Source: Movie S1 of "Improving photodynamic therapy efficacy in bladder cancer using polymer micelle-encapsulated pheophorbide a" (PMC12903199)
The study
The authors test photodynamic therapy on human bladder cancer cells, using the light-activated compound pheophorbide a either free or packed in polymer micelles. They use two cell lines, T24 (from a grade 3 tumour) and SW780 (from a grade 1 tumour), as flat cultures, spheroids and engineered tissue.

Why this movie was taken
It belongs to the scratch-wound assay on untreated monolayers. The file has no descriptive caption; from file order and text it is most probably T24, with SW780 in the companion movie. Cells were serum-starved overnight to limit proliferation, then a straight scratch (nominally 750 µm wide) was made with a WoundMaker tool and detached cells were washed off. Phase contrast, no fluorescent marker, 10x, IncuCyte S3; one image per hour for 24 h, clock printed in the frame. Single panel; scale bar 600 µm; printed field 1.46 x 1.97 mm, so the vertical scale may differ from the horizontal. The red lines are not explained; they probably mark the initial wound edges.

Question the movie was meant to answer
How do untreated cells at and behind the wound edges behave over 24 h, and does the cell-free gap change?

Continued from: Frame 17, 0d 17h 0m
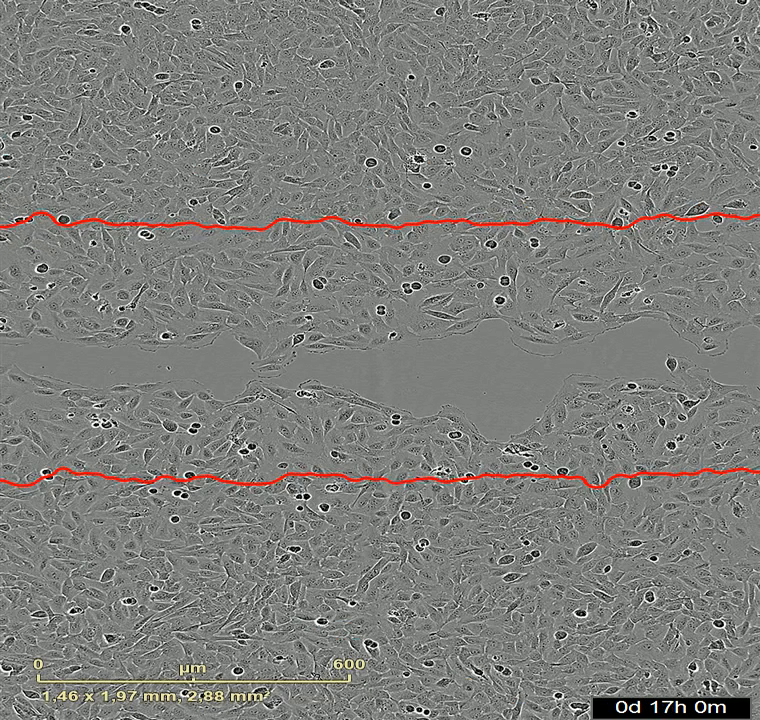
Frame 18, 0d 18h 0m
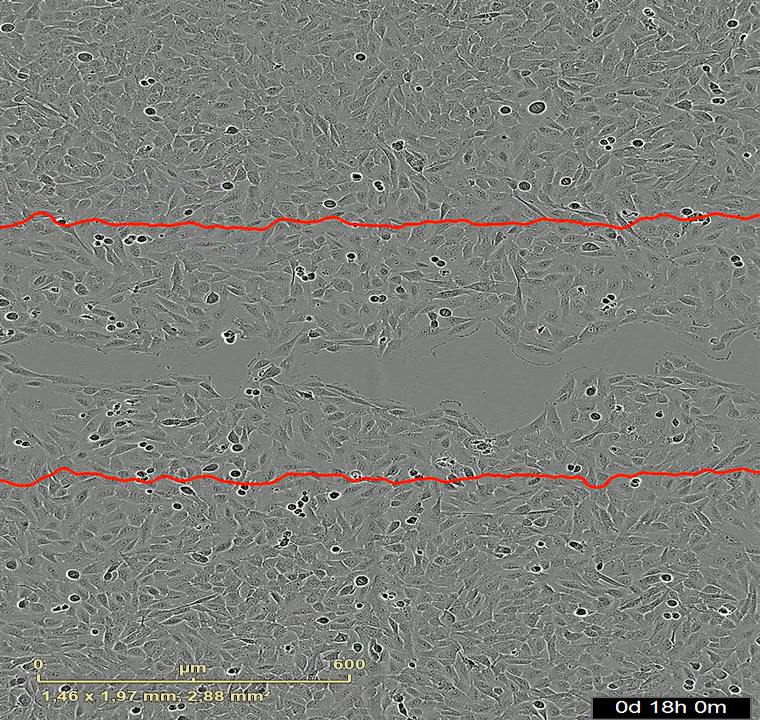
The sheet makes its first bridge across the wound: the facing lobes that were 20 to 25 µm apart now touch. At the junction, cells crowd together, one compact and dense, and thin processes run into the lower lobe, while scalloped lamellipodia persist on the free flanks. Contact has probably suppressed protrusion locally, as in contact inhibition of locomotion; whether cadherin junctions form cannot be seen. A tight round pair occupies the place of a spread cell of the lower lobe, so division may coincide with joining.

At the other narrow crossing, the compact former loner is no longer recognisable, and flat cells with a broad lamellipodium occupy the lobe tip. Temporary retraction with re-spreading now seems likelier than prolonged rounding, though a quick division or replacement is possible. About 25 µm remains there.

Elsewhere progress stays uneven. A forward upper lobe gains roughly 25 µm, but the bay beside it stalls, and the debris-laden floor gains only about 15 µm, leaving a gap of some 315 µm. The granular clump now lies about 70 µm along the wound from its former place, toward the bay's shallower flank, probably carried there by moving cells. Round pairs show division continuing.

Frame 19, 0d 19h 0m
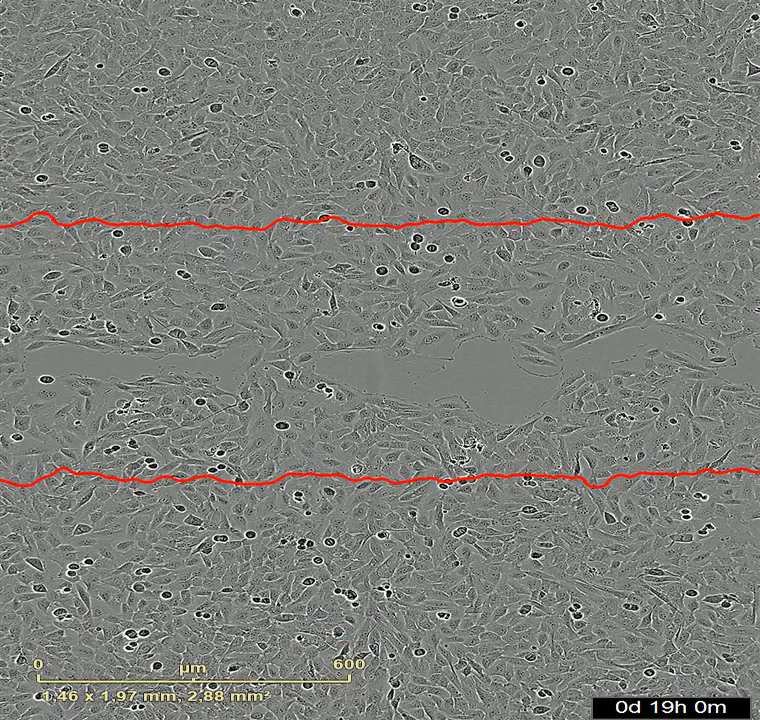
The sheet goes from a single crossing to breaking the wound into separate pockets. The first bridge roughly doubles in width, to about 150 µm, so contact has held. Cells now run continuously through it; its flanks keep a scalloped lamellipodial rim on one side and a smooth, concave margin on the other, so cells protrude only where free substrate remains, and tension may help draw the corner in. The round pair there has been replaced by flat, elongated cells, supporting rapid re-adhesion of daughters, while another compact, bright cell, probably mitotic, sits within the bridge.

At the other narrow crossing, the former loner's lobe and the lobe opposite now seem to touch, though a thin outline between them leaves firm adhesion uncertain.

The widest pocket shrinks from about 315 to 235 µm: the stalled upper bay gains roughly 50 µm and the debris-laden floor about 30 µm, its fastest advance in hours. The lagging cells were therefore delayed, not unable to move. Round pairs remain common, so division continues.

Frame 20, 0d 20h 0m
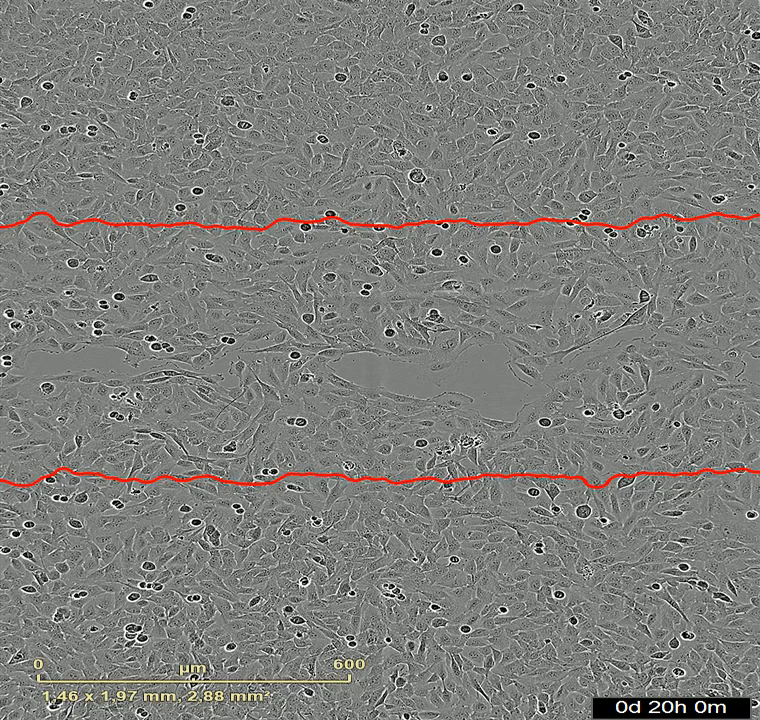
The sheet now closes mainly by shrinking the separate pockets, fastest where opposing margins are already close. Next to the first bridge, upper cells push lamellipodia downward while elongated cells line the lower margin, narrowing that stretch from about 70 to 25 µm. The pocket's far end hardly changes, so closure is not a uniform ring contraction like a purse string; local crawling explains it better.

At the former loner's crossing, the outline between the lobes is no longer clear and flat cells span it, making a real bridge likelier. Beyond it, broad lamellipodia from the lower side overrun most of the neighbouring pocket, beneath a long, taut spindle cell probably stretched between separating attachments.

The widest pocket narrows only from about 235 to 210 µm, mostly from above. The debris-laden floor barely moves, so its earlier gain was a burst rather than lasting release. Round pairs appear at new places, showing that division continues, also close to the remaining margins.

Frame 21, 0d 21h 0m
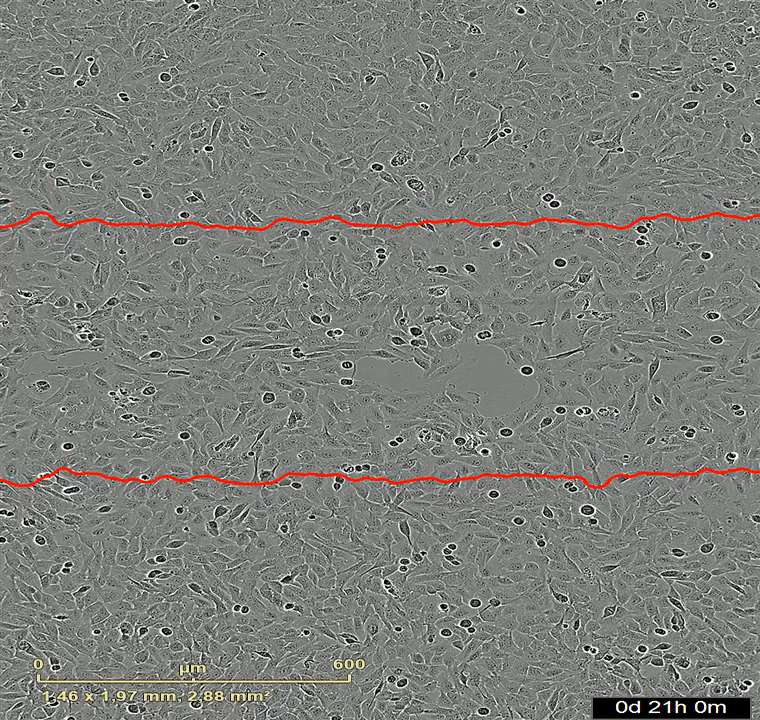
The sheet closes what is nearly shut first, leaving one large hole and a small remnant. Beside the first bridge, the 25 µm stretch is now covered by long cells lying along the seam, and the pocket beyond it shrinks in length and to roughly 25 to 55 µm wide. Beyond the former loner's crossing, no clear bare margins remain, so lamellipodia have probably met there. The long, taut spindle cell is gone and a shorter spindle lies nearby, consistent with one end letting go and recoiling.

The central pocket's narrow corner closes in by about 50 µm, and cells from opposite sides approach at its waist, perhaps about to split it. Its wide end still spans about 200 µm, and the debris-laden floor gains only about 10 µm. The ragged far margin there has become a smooth arc, suggesting tension without rapid closure, so crawling still explains closure better.

Round cells, probably mitotic, sit at both ends of this pocket, so division continues at the margins.

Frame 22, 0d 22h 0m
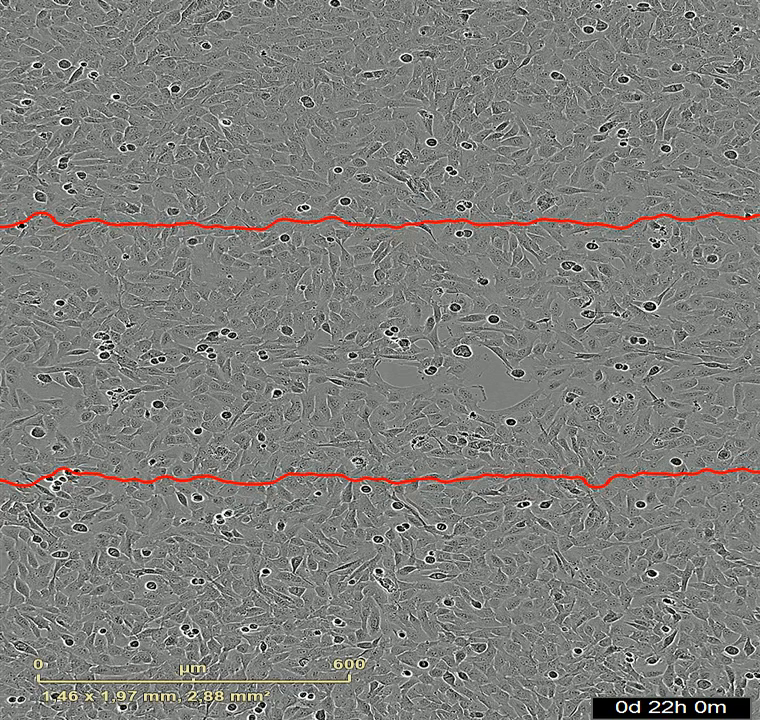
The sheet keeps filling its last large hole, again mainly from above, and its waist now looks crossed. The upper margin slants across the wide end, cutting its span from about 200 to roughly 140 µm, while the debris-laden floor gains only about 20 µm. A long spindle runs along that margin to a compact, bright cell, which is probably dividing or retracting while still tethered; a round cell already stood near there at 21 h. The straight edge suggests tension, although neighbours crawling in behind it could advance the margin too.

The pocket's narrow end closes by another 40 to 45 µm. Flat and elongated cells now occupy the place of two bright cells there, consistent with re-adhesion after division. At the waist, very flat cells from both sides appear to meet, leaving a patch about 70 to 80 µm across on one side and the main hole on the other; the contact is too thin to judge its firmness. A dense, bright cell sits at this crossing, so rounding there has not prevented the split. A large, irregular bright cell beside it could be dividing or dying.

The small remnant near the first bridge is now hard to distinguish from a very flat cell.

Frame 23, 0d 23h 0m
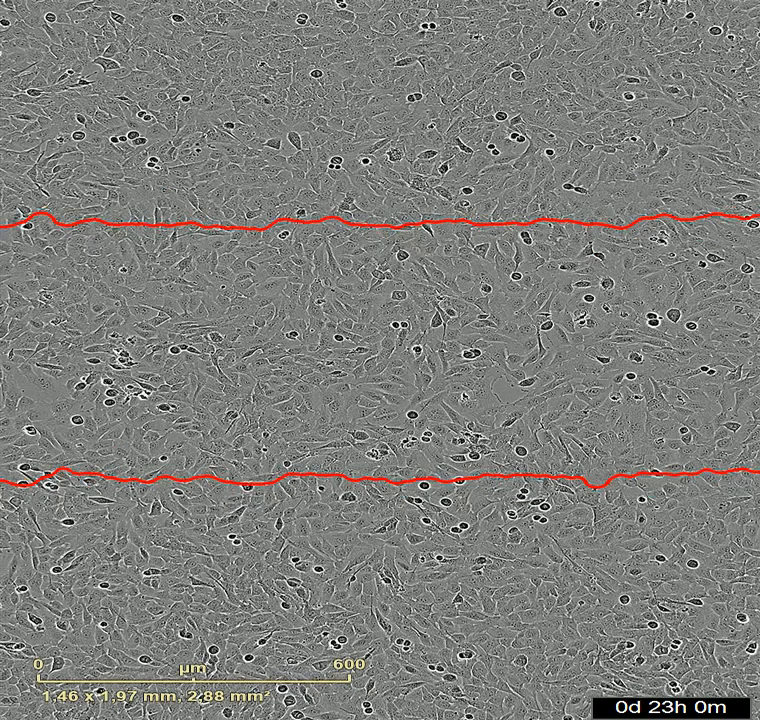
The sheet has nearly sealed its last large hole. The main hole, still about 140 µm wide at 22 h, is reduced to a bare-looking patch of roughly 70 to 80 µm, and even that could partly be a very thin lamellipodium. Flat cells with visible nuclei now occupy the former narrow end and waist, so whole cells have moved in, not just their margins. Closure probably speeds up because cells converge from several sides on little remaining area. The remnant's scalloped rim favours crawling over a purse string.

The taut spindle is gone from the upper margin and flat cells have filled in there, so any tethering was short-lived. A dense, oval cell still borders the patch about 30 µm from where the compact, bright cell stood. It is probably the same cell, now less rounded, though replacement between frames is possible. A tight round pair sits near the large, irregular bright cell's place at the waist, making division likelier than death, though identity is uncertain. Round pairs remain scattered through the sheet, so confluence has not visibly stopped division.

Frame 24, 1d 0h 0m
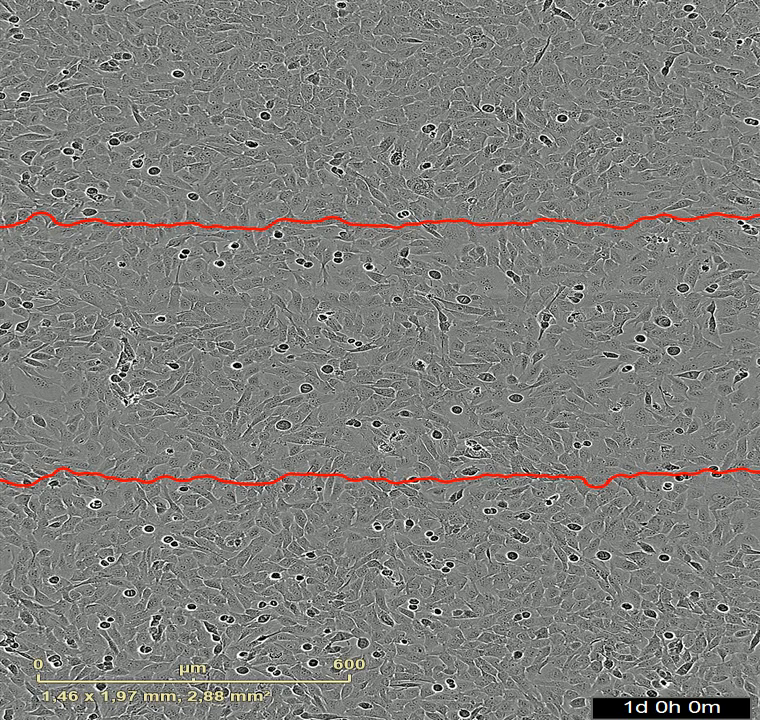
The sheet has now closed the wound: no clearly bare substrate remains along the former gap. Flat cells with visible nuclei cover the last 70 to 80 µm patch, and its scalloped rim is gone, so neighbours have probably crawled or re-spread across it. An oval, bright cell sits at this spot; it may be the dense cell from the patch's margin, now rounding for mitosis. Smooth patches elsewhere still look like very flat cells.

The sheet has not become quiescent. Round cells and pairs remain scattered inside and outside the old wound, and one near the closure site has a central bar suggesting a metaphase plate. Contact has removed the free edges without visibly stopping division, as might be expected with mutant HRAS if these are T24.

The original debris clump probably persists as a compact granular patch within the continuous layer, so at most it delayed closure locally. A separate column of bright, granular cells far along the wound has gathered where debris and round cells lay an hour earlier. Over the day, some 700 µm closed at about 29 µm/h from both sides together. Migration led this, but because division persisted, the assay does not isolate motility.

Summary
Loss of neighbours probably freed edge cells to build lamellipodia, grip the plastic and pull their bodies forward, with rows behind following. Thin margins crossed the marked edges by 2 to 3 h, and nuclei followed by 5 h. From about 7 h, round cells and tight pairs, mostly probable mitoses, became common; flat cells replaced many within about an hour, so daughters seem to regain grip quickly. This wave was highest near 11 to 12 h and fell by about 40% by 14 h outside the wound, but division never stopped. The fronts became lobed as leaders advanced, stalled or rounded. One tip cell separated at 13 h, stopped advancing, and resumed by 15 h with a cell at its rear. Facing lobes first met at 18 h, splitting the wound into pockets that cells filled by local crawling rather than a uniform purse string. No clearly bare gap remained at 24 h.

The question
Yes, clearly for the gap: it falls from about 700 µm (0 h) to 350–490 µm (9 h) and, away from the leading lobe, 120–360 µm (15 h), is bridged at 18 h, lies in pockets at 19 h, and is closed at 24 h. From 3 to 17 h it narrows at about 37 µm/h on average, the upper front contributing more than the lower (roughly 58%). Micrometre values use the printed field height; round cells look about 1.4 times too wide in the frame, which supports it, whereas the scale bar applied vertically would make values about 30% smaller. Cells at both edges advance as mostly continuous, uneven fronts, while cells behind follow and divide. The movie answers only partly how much each process contributes: unlabelled hourly frames cannot separate migration, spreading and division, or show junctions. In the companion movie, cells enter more singly and bare substrate remains at 24 h. That is not what E-cadherin alone predicts if this is T24, which lacked it in other work (PMC4107965), so line identity and adhesion need checking; one field of each cannot compare the lines.

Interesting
1. Cells divide despite starvation, in a wave that rises near 7 h, ebbs by 14 h and leaves division persisting at closure. The ebb favours partial synchrony, such as joint release from a late-cycle delay; mutant HRAS, known in T24 (PMC4747218), may weaken arrest. I am fairly sure of division, unsure of cause. Test with H2B and FUCCI imaging, unscratched controls and a division block; the block would also show how far closure depends on division.

2. The detached leader stops advancing, then resumes with a cell behind it. Followers may suppress rear protrusion and keep it polarised outward. Confidence is low: this is one cell, and a missed division is possible. Test with five-minute imaging, a Rac biosensor and laser removal of followers.

3. The debris-laden margin lags for hours and forms a concave arc. Its floor advances fastest, about 30 µm, in the hour after the clump shifts sideways at 18 h, then slows again. Damaged cells may block traction, or faster flanks may hold it under tension. I am confident of the delay, not the cause. Test with viability dye, debris removal or addition, traction microscopy and laser cuts.

